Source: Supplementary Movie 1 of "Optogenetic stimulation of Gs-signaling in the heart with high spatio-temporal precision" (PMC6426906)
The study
The authors express JellyOp, a light-sensitive Gs-protein-coupled opsin from the jellyfish Carybdea rastonii, in mouse embryonic stem cell-derived cardiomyocytes and in mouse hearts, and test what illumination does to cAMP and heart cell function, compared with the beta-adrenergic agonist isoprenaline.

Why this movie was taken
It is part of the tests in cultured embryoid bodies (clumps of differentiating stem cells that contain spontaneously beating cardiomyocytes). One JellyOp-expressing embryoid body, plated on a coverslip, is filmed. The stem cell line also expresses GFP, but no fluorescence is shown: the greyscale image is transmitted infrared light (760 nm), used so that imaging does not activate JellyOp. The blue square drawn in the upper right corner marks when the light stimulus is on (309 nW per square mm; 470 nm LED in the methods). Single panel, played at double speed. The camera recorded at 51 frames per second; the movie's exact frame interval, the stimulus duration in it and the scale are not given.

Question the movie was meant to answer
Does the beating of the embryoid body differ between periods with and without light, and if so, how and when?

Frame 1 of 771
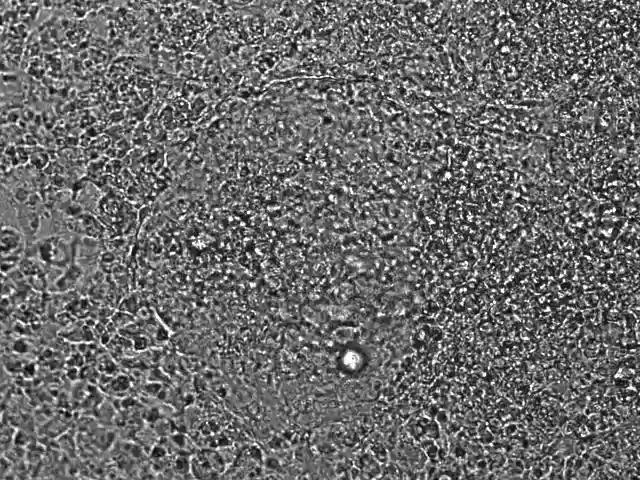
The embryoid body is a mixed tissue in which pacemaker-like cardiomyocytes fire spontaneously and, in such cultures, pass the action potential to neighbouring cardiomyocytes through gap junctions. Calcium entering through L-type channels triggers more release from the sarcoplasmic reticulum, the sarcomeres shorten, and the contracting cells drag the non-muscle cells attached to them. Here the densely packed, granular body is probably several cell layers thick, while flatter cells with distinct outlines spread over the coverslip around it, and a curved border partly separates the two. Unstained tissue shows only refractive contrast, so cardiomyocytes cannot be told apart by eye; beating will have to be read from tissue displacement.

The experiment adds a light switch to the beta-adrenergic pathway. Illuminated JellyOp should activate Gs and adenylyl cyclase, raising cAMP. In heart cells, cAMP opens HCN pacemaker channels more readily and, through PKA, boosts calcium cycling, so faster beating is the prediction.

No stimulus marker is present, so the tissue is in its unstimulated state, with JellyOp presumably inactive and Gs signalling at its basal level, since the infrared light should not excite the opsin. One still frame cannot show whether the cardiomyocytes are beating or quiescent; the following dark frames must set that baseline.

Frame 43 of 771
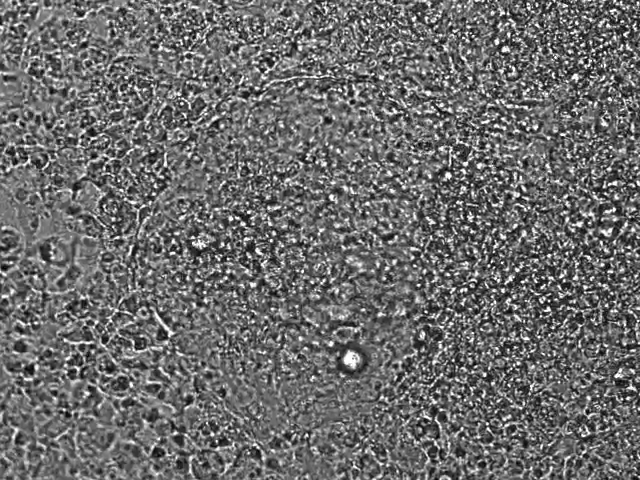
The cardiomyocytes do not contract in this stretch of darkness, but the tissue is probably finishing its recoil from an earlier, unseen beat. There is no coordinated shortening: the grains of the thick body, the curved border and the flatter cells keep their places relative to one another. Tracked closely, the tissue around the centre only eases outward by a fraction of a grain, fast at first and then ever more slowly. That decelerating return is what stretched neighbours and passive elastic tissue would give at the end of a relaxation, although slow drift cannot be excluded.

With no stimulus marker on, this fits basal cAMP with slowly firing pacemaker cells, so a long diastole is likelier than true quiescence. In other stem cell-derived cardiomyocyte cultures, beating can also come in bouts separated by pauses, as weakly coupled or immature pacemakers fail to reach threshold, and a pause remains possible. A longer dark record is needed before any later beating can be credited to JellyOp.

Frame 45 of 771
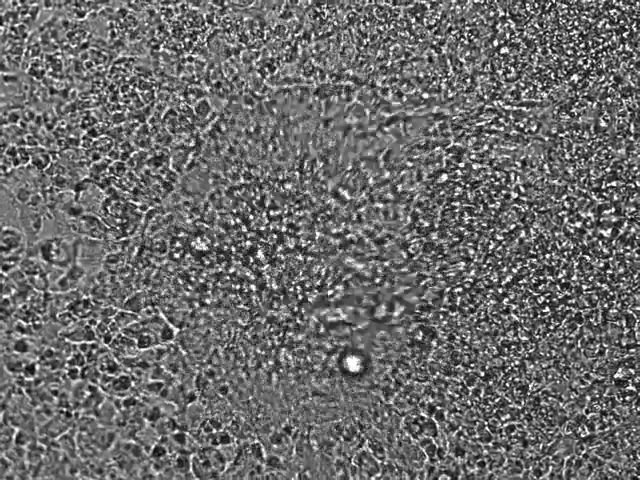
The cardiomyocytes contract spontaneously in the dark. Within two frames, after the long still stretch, grains across the central part of the body shift together. Those toward its denser flank are drawn inward, while the bright rounded cell or debris riding on the tissue is carried slightly away from the centre. The far flank and outermost flat cells barely move, so the force probably comes from a central patch of muscle pulling on passive neighbours. The smooth patches are a compression effect of fast motion, not thinning tissue.

Such an abrupt, wide onset suggests that one action potential spread through gap junctions and released calcium almost together in many cells, although no wavefront can be resolved. Relaxation is not yet visible.

With no stimulus marker on, this beat needs no light-activated JellyOp; basal pacemaking suffices. It rules out the true quiescence considered earlier, leaving a long diastole or a pause between bouts. The next dark interval is needed to estimate the baseline rate.

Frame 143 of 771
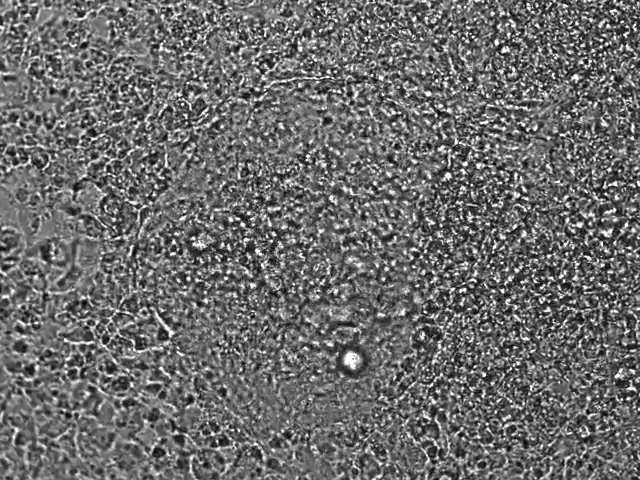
The cardiomyocytes complete the first beat, rest, then contract and relax once more, all in darkness. The tissue converges on the centre of the body for only about eight frames at half height, then springs back: by frame 61 nearly nine tenths of the displacement is gone. A slow tail follows, and the last tenth takes some 40 frames more. The fast phase fits calcium being cleared by SERCA and the sodium-calcium exchanger while stretched neighbours pull the muscle back; the tail is probably viscoelastic settling of the passive tissue, or slow loss of the last calcium.

The second contraction starts at about frame 125, reaches the same size, and draws the central grains and bright rounded body along the same paths. The same coupled patch of muscle is therefore probably recruited each time. By frame 143 about nine tenths has again relaxed.

The two beats lie about 82 frames apart, with nothing between them. This favours slow pacemaking with a long diastole over a pause between bouts, but two beats cannot establish regularity. Without light, they provide a provisional baseline for testing JellyOp.

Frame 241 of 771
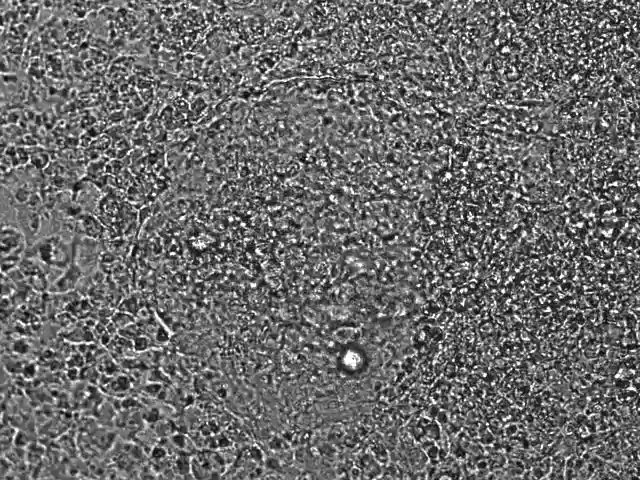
The cardiomyocytes fire a third spontaneous beat, still without the light stimulus, and the dark rhythm now looks fairly regular. The tissue is at rest through frame 203, half shortened between 205 and 206, and about nine tenths relaxed by 221. Grains at the denser flank again move inward while the bright rounded body shifts slightly outward, and the excursion matches that of the first two beats. This repeated strain pattern supports recruitment of the same coupled muscle patch, although it cannot locate the pacemaker.

The second and third beats are about 79 frames apart, against 82 for the first interval. The stillness before the first beat was shorter than one such cycle, so it needs no pause between bouts and was probably ordinary diastole. The pacemaker cells may be depolarising slowly through HCN current and sodium-calcium exchange, under basal cAMP, before each threshold crossing.

At frame 241 the tissue is almost fully settled. If this pacing continues in darkness, the next contraction should come roughly 45 frames later; a clearly earlier beat under light would suggest acceleration.

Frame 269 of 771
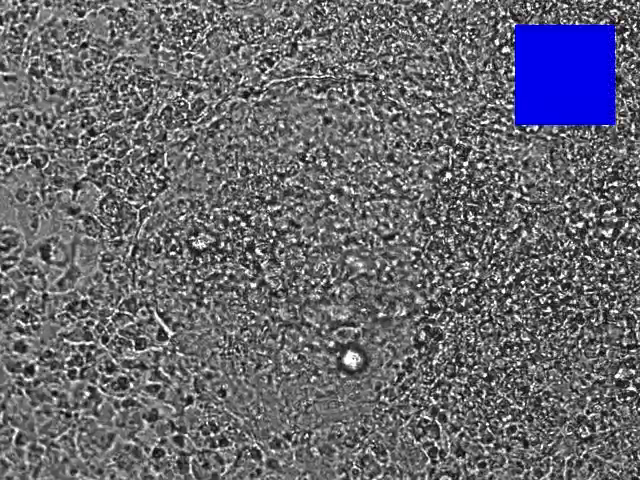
The light stimulus begins between frames 264 and 269, while the cardiomyocytes are still in diastole. No contraction is visible from 241 to 269: the central grains, the curved border and the bright rounded body all hold their resting positions.

Light should now isomerise JellyOp's retinal, letting the opsin activate Gs and so adenylyl cyclase. This cascade cannot be seen here. In heart cells generally, cAMP accumulation and PKA phosphorylation take seconds, so the lack of an immediate mechanical response is expected. A Gs-coupled opsin does not pass depolarising current as channelrhodopsin does, so light onset need not trigger a beat directly.

The stimulus also arrives late in the cycle, just before the next dark-paced beat was due. The first beat under light will therefore be a weak test of acceleration, because its diastolic depolarisation was mostly completed in darkness. The intervals between later beats will be more informative.

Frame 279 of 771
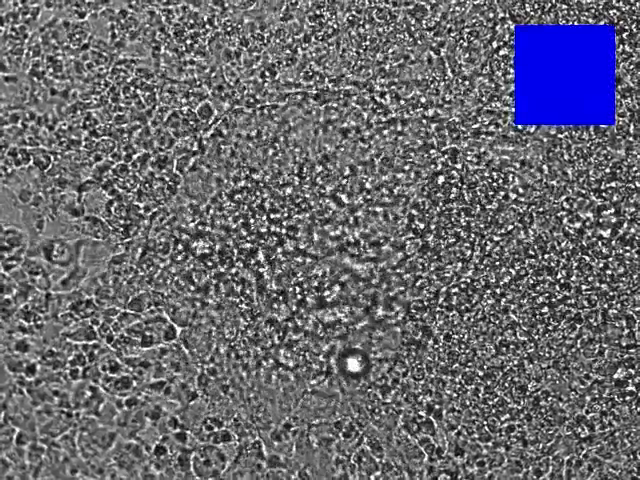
The cardiomyocytes fire their first beat under light, somewhat earlier than the dark rhythm predicted but too soon to credit to JellyOp. The tissue is at rest at frame 273, about a quarter shortened at 275, and close to full shortening at 279. Grains at the denser flank are drawn inward and the bright rounded body is carried outward, so the same coupled patch is probably recruited. Shortening takes about six frames as calcium engages the cross-bridges, as in the dark beats. The coarser central grain may come from muscle thickening out of focus, or from compression.

This beat comes about 70 frames after the third, against dark intervals of 82 and 79. Some 62 of those 70 frames passed in darkness, and only about seven separate light onset from the beat, probably a fraction of a second and too little for much cAMP to accumulate. Beat-to-beat variation, or a slow upward drift in rate that began before the light, is therefore the likelier cause. Any JellyOp effect should show in the next diastole, the first to run entirely under light.

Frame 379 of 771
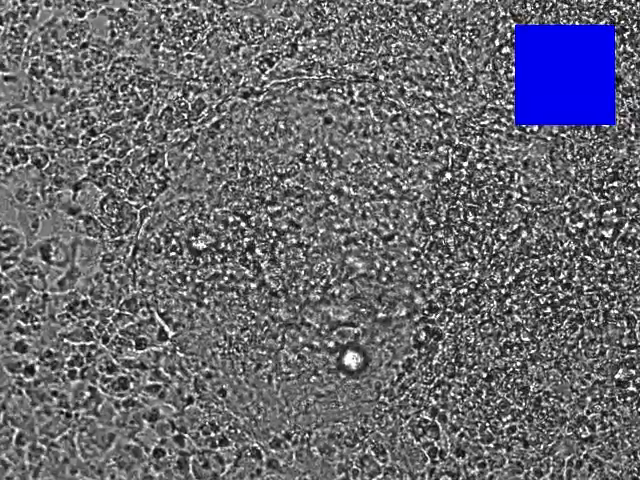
The cardiomyocytes relax from their first beat under light and then fire a second one, near frame 349, at close to the dark spacing. The first recoil is as prompt as in darkness, with nine tenths of the displacement gone by about frame 291, and the tissue then stays quiet until 347. From 349 to 355 both flanks converge again and the bright rounded body is pushed outward; by 363 the muscle has mostly let go, and it is still settling at 379.

This second beat follows the first by about 73 frames, against 82 and 79 in darkness and 70 for the cycle that straddled light onset. The first diastole spent entirely under light is therefore hardly shortened. The size and duration of the contraction are also unchanged.

The lack of response so far probably reflects the lag of the Gs pathway: cAMP must build up before HCN gating and PKA-dependent calcium cycling change. In other embryoid bodies, opsins of the JellyOp and melanopsin type speed beating over roughly 10 to 50 seconds (PMC8721037). The next interval under light should be more telling.

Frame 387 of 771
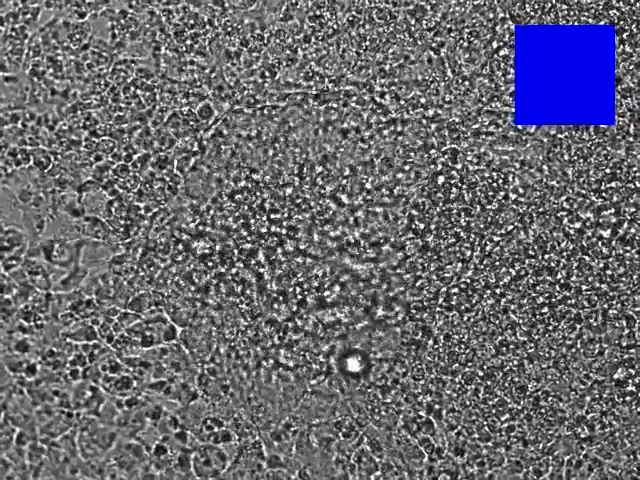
The cardiomyocytes fire again after an interval that has suddenly halved: this contraction comes only about 35 frames after the beat near 349, against 73 for the cycle before. The tissue is still in late relaxation at frame 381, about a third shortened at 383, and near full shortening at 387. Both flanks converge, the curved border is pulled inward and the bright rounded body is pushed outward, so the same coupled patch is probably pulling. Shortening takes about six frames to the same depth as before, so the change lies in the timing of firing and not in how the muscle contracts.

The light has now been on for about 115 frames. Rising cAMP, acting through HCN channels and PKA-driven calcium cycling, would steepen diastolic depolarisation and bring threshold forward. A gradual steepening should shorten the cycle by degrees, however, and a halving in one step could also mean that a faster pacemaker has taken over, or that every second impulse was previously blocked and now gets through. One short interval could still be an early extra beat; the next ones will show whether the rate holds.

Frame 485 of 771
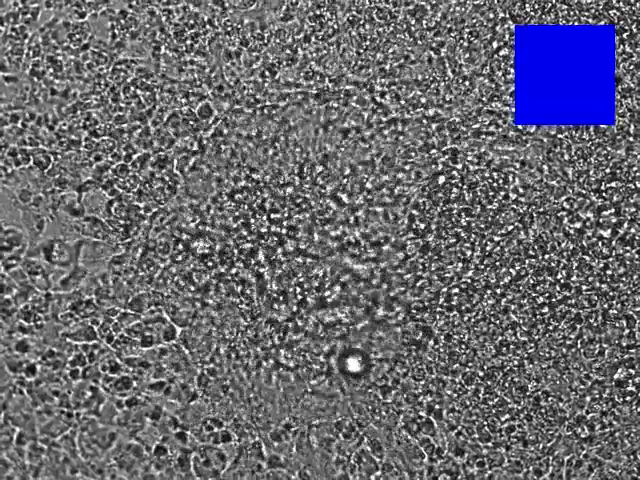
The cardiomyocytes now hold a rate more than twice the dark one under light. After the contraction at 387 the same muscle patch fires near 418, 451 and 483, drawing flank grains inward and pushing the bright body outward. The intervals are about 35, 32 and 32 frames, against roughly 80 in darkness, with no extra beats between. The early beat at 383 was therefore the start of a sustained fast rhythm.

The shift is delayed and abrupt, then drifts slightly faster. The delay is expected if JellyOp must first raise cAMP; HCN opening and PKA-boosted calcium cycling probably steepen pacemaker depolarisation, while the single-step halving leaves a pacemaker switch or relief of blocked conduction open.

Diastole absorbs nearly all the shortening, because each contraction still lasts about eight frames at half height. The fast recoil is intact, but the next beat cuts off its slow tail, so the patch now starts each beat still drawn in by almost a tenth of a full excursion. Contraction size is close to unchanged. Spontaneous drift or a direct light effect remains possible; recovery in darkness would help test the former.

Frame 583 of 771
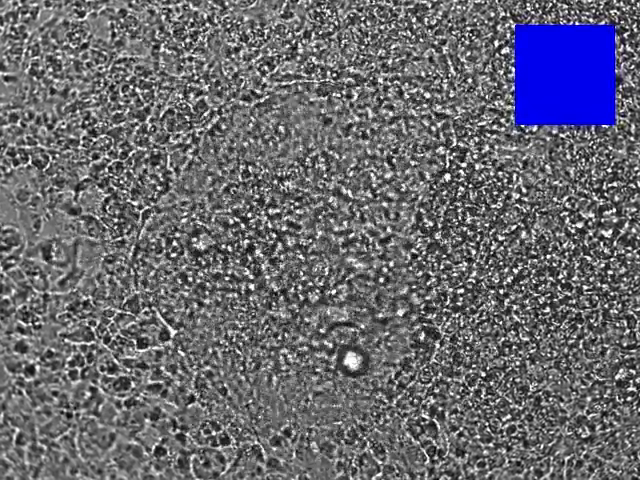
The cardiomyocytes keep beating fast while the light stays on, and the rhythm quickens slightly with each cycle. The same muscle patch fires near frames 514, 544 and 572, at intervals of about 31, 30 and 29 frames, so the acceleration is sustained and still growing slowly. This smooth shortening is what a continuing rise in cAMP or PKA phosphorylation would give, with pacemaker depolarisation steepening step by step.

The border springs back quickly after each beat but does not reach its dark resting place. Tissue on all sides of the centre stays drawn inward by about 1.2 grains' jitter-scale units, roughly an eighth of a full excursion, before the next contraction. Shortened diastole truncates the slow tail, and incomplete calcium clearance may add some residual tension.

At frame 583 the patch is in the last part of relaxing from the beat near 572, so its partial displacement is neither a new onset nor a weaker beat.

Continued illumination probably keeps JellyOp driving Gs, balancing cAMP production against phosphodiesterase breakdown. In other cells this bleach-resistant opsin sustains raised cAMP under repeated flashes (PMC3265508). No desensitisation shows yet, but only returning to darkness can test whether the rhythm depends on light.

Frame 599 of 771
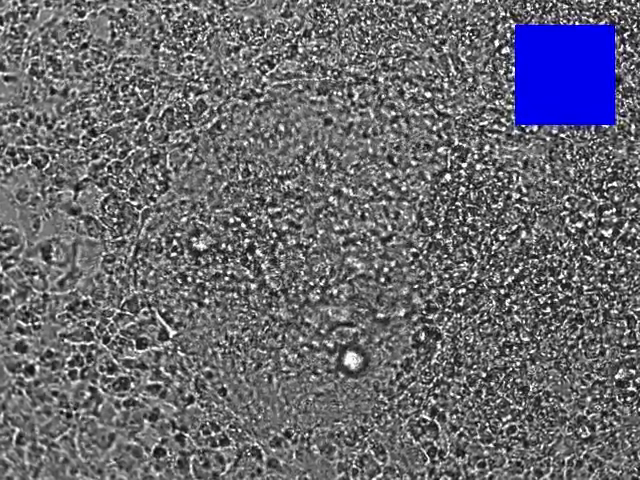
The cardiomyocytes finish one fast beat, pass through a short diastole and are just beginning the next, with the light still on. At frame 583 the muscle was in the last part of its relaxation: no shortening follows, and the flank grains, curved border and bright rounded body keep easing back until 597. The tissue never becomes fully still, because the slow tail of relaxation fills the whole pause. Calcium clearance still produces a prompt main recoil before the next firing, and pacemaker cells probably use the pause to depolarise again, more steeply than in darkness if cAMP remains raised.

At frame 599 the easing reverses. The grains around the centre start to move inward together, by only about a twentieth of a full excursion, which marks the onset of shortening rather than a mere change in texture. The preceding contraction began near 571, so this cycle is about 28 frames long, slightly shorter than the one before it. The rate has therefore not slowed.

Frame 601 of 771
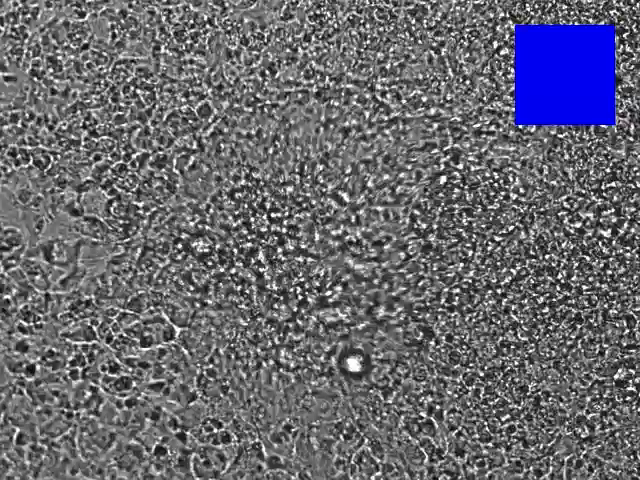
The cardiomyocytes are shortening in another beat under light, ending a short diastole. The tissue has barely begun to move at frame 599; by 601 about three quarters of the displacement is reached, with the central grains shifted together and the bright rounded body pushed outward. One action potential has probably spread through the gap junctions and released calcium almost together across the same patch.

The previous contraction was half complete near frame 572 and this one near 600, so the interval is about 28 frames, a little shorter than the 29 before it and barely over a third of the roughly 80 in darkness. Sustained cAMP, acting on HCN channels and calcium cycling, would keep diastolic depolarisation steep.

The first dark beat also appeared within two frames, so this abrupt onset does not show that shortening itself is faster under light. The clearest effect remains on pacing. Peak contraction is not yet reached, so its strength cannot be compared.

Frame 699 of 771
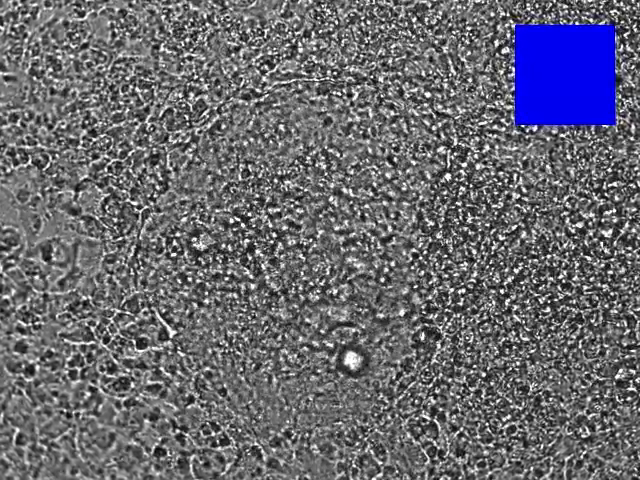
The cardiomyocytes keep beating fast and very regularly under continuous light, and their quickening is levelling off. After the beat at 600, the muscle patch fires near frames 628, 656 and 683, pulling the flank grains inward and pushing the bright body outward. The intervals are about 28, 28 and 27 frames, against 29 to 31 a few beats earlier and roughly 80 in darkness. No beat is dropped or delayed: the partial displacement near 666 is the end of the contraction that began near 654.

This flattening fits cAMP production by JellyOp-driven Gs coming into balance with phosphodiesterase breakdown, or pacemaker depolarisation approaching the fastest rate that recovery of its channels and calcium stores allows. No loss of JellyOp's effect appears.

The main recoil still follows each contraction promptly, but relaxation is never complete. At frame 699 the tissue is still easing back, and before each beat the patch remains drawn in by about a sixth of a full excursion, more than a shortened tail alone would leave. Some residual tension may be building, although slow tissue displacement could contribute. Dependence on light remains untested without a return to darkness.

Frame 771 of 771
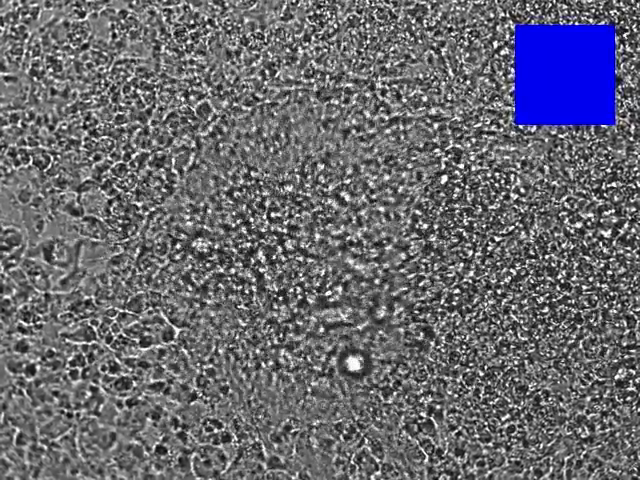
The cardiomyocytes keep their fast rhythm to the end of the movie, with the light still on. The same muscle patch fires near frames 710, 737 and 764, drawing the flank grains inward and displacing the bright body; at 747 it is finishing the second of these beats and at 771 it is relaxing from the last. The intervals are all about 27 frames, so the rhythm has become steady at nearly three times the dark rate, with no sign of irregularity or fading.

The contraction lasts about eight frames at half height, as in darkness, and recoils promptly. The patch still starts each beat drawn in by more than a sixth of an excursion, so the excursion itself is slightly smaller than in darkness even though the peak reaches a little further inward. Gs signalling therefore shows as pacing here, without a visibly stronger beat.

The delayed, sustained acceleration fits JellyOp raising cAMP and steepening pacemaker depolarisation to a new plateau. The movie ends without returning to darkness, so it cannot show reversibility or exclude drift; an opsin-free control would test for direct light effects.

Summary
The embryoid body contains coupled cardiomyocytes that probably share one pacemaker-driven action potential, so a single muscle patch shortens and draws the surrounding tissue toward the centre of the body. In darkness it beat spontaneously near frames 45, 126 and 206. The stimulus came on just before frame 269. Two beats, near 276 and 349, still came at 70 to 73 frames, close to the dark spacing of about 80. The next interval, ending near 384, was only 35 frames, and the cycle then shortened smoothly to a steady 27 frames, held until the movie ended at 771 with the light on. Each contraction lasted about eight frames at half height throughout; diastole alone was cut. The delay and persistence fit JellyOp driving Gs, with cAMP rising until HCN channels and PKA-boosted calcium cycling depolarise pacemaker cells faster. None of these molecular steps is visible here.

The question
Yes, beating differed: its rate rose nearly threefold under light. In darkness the two intervals were 82 and 79 frames. Under light, after a lag of about 80 frames, the interval halved between the beats at 349 and 384 and then fell through 35, 32, 31 and 29 to a plateau of 27, with no dropped beats. If the file holds every camera frame at 51 per second, which is not stated, that is about 40 rising to 113 beats per minute, with the first short interval complete some 2 seconds after light onset. In other embryoid bodies, opsins of the JellyOp and melanopsin type activated over roughly 10 to 50 seconds (PMC8721037). Two limits matter. The interval before the first beat under light, mostly dark, was already shortened to 70, so some drift may have begun before the light. There is also no return to darkness and no opsin-free control, so reversibility and dependence on JellyOp remain untested.

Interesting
First, the response had two parts: the cycle halved within one beat, from 73 to 35 frames, then quickened gradually. Smoothly rising cAMP explains the second part better than the first. A faster pacemaker may have taken over, or every second impulse may have failed to reach the muscle until cAMP improved conduction; no small contraction appeared midway through the dark cycles. Confidence is high for the timing, low for either mechanism. Voltage imaging of the whole body would separate them.

Second, rate rose without a larger excursion, although Gs signalling usually strengthens contraction. Each beat's excursion fell by roughly 7 per cent, while the peak moved slightly further inward. Immature calcium stores, or the shorter filling time at high rate, could mask stronger contraction. Confidence is moderate, since displacement is not force. Calcium imaging and force measurement at a fixed paced rate would test this.

Third, the patch did not relax completely at the fast rate. It began each late beat drawn in by about a sixth of an excursion, roughly three times what remained at the same delay after a dark beat. Residual tension from incomplete calcium clearance or viscoelastic creep could explain this. Confidence is moderate for the observation, low for the cause. Diastolic calcium imaging, and watching recovery in darkness, would distinguish them.

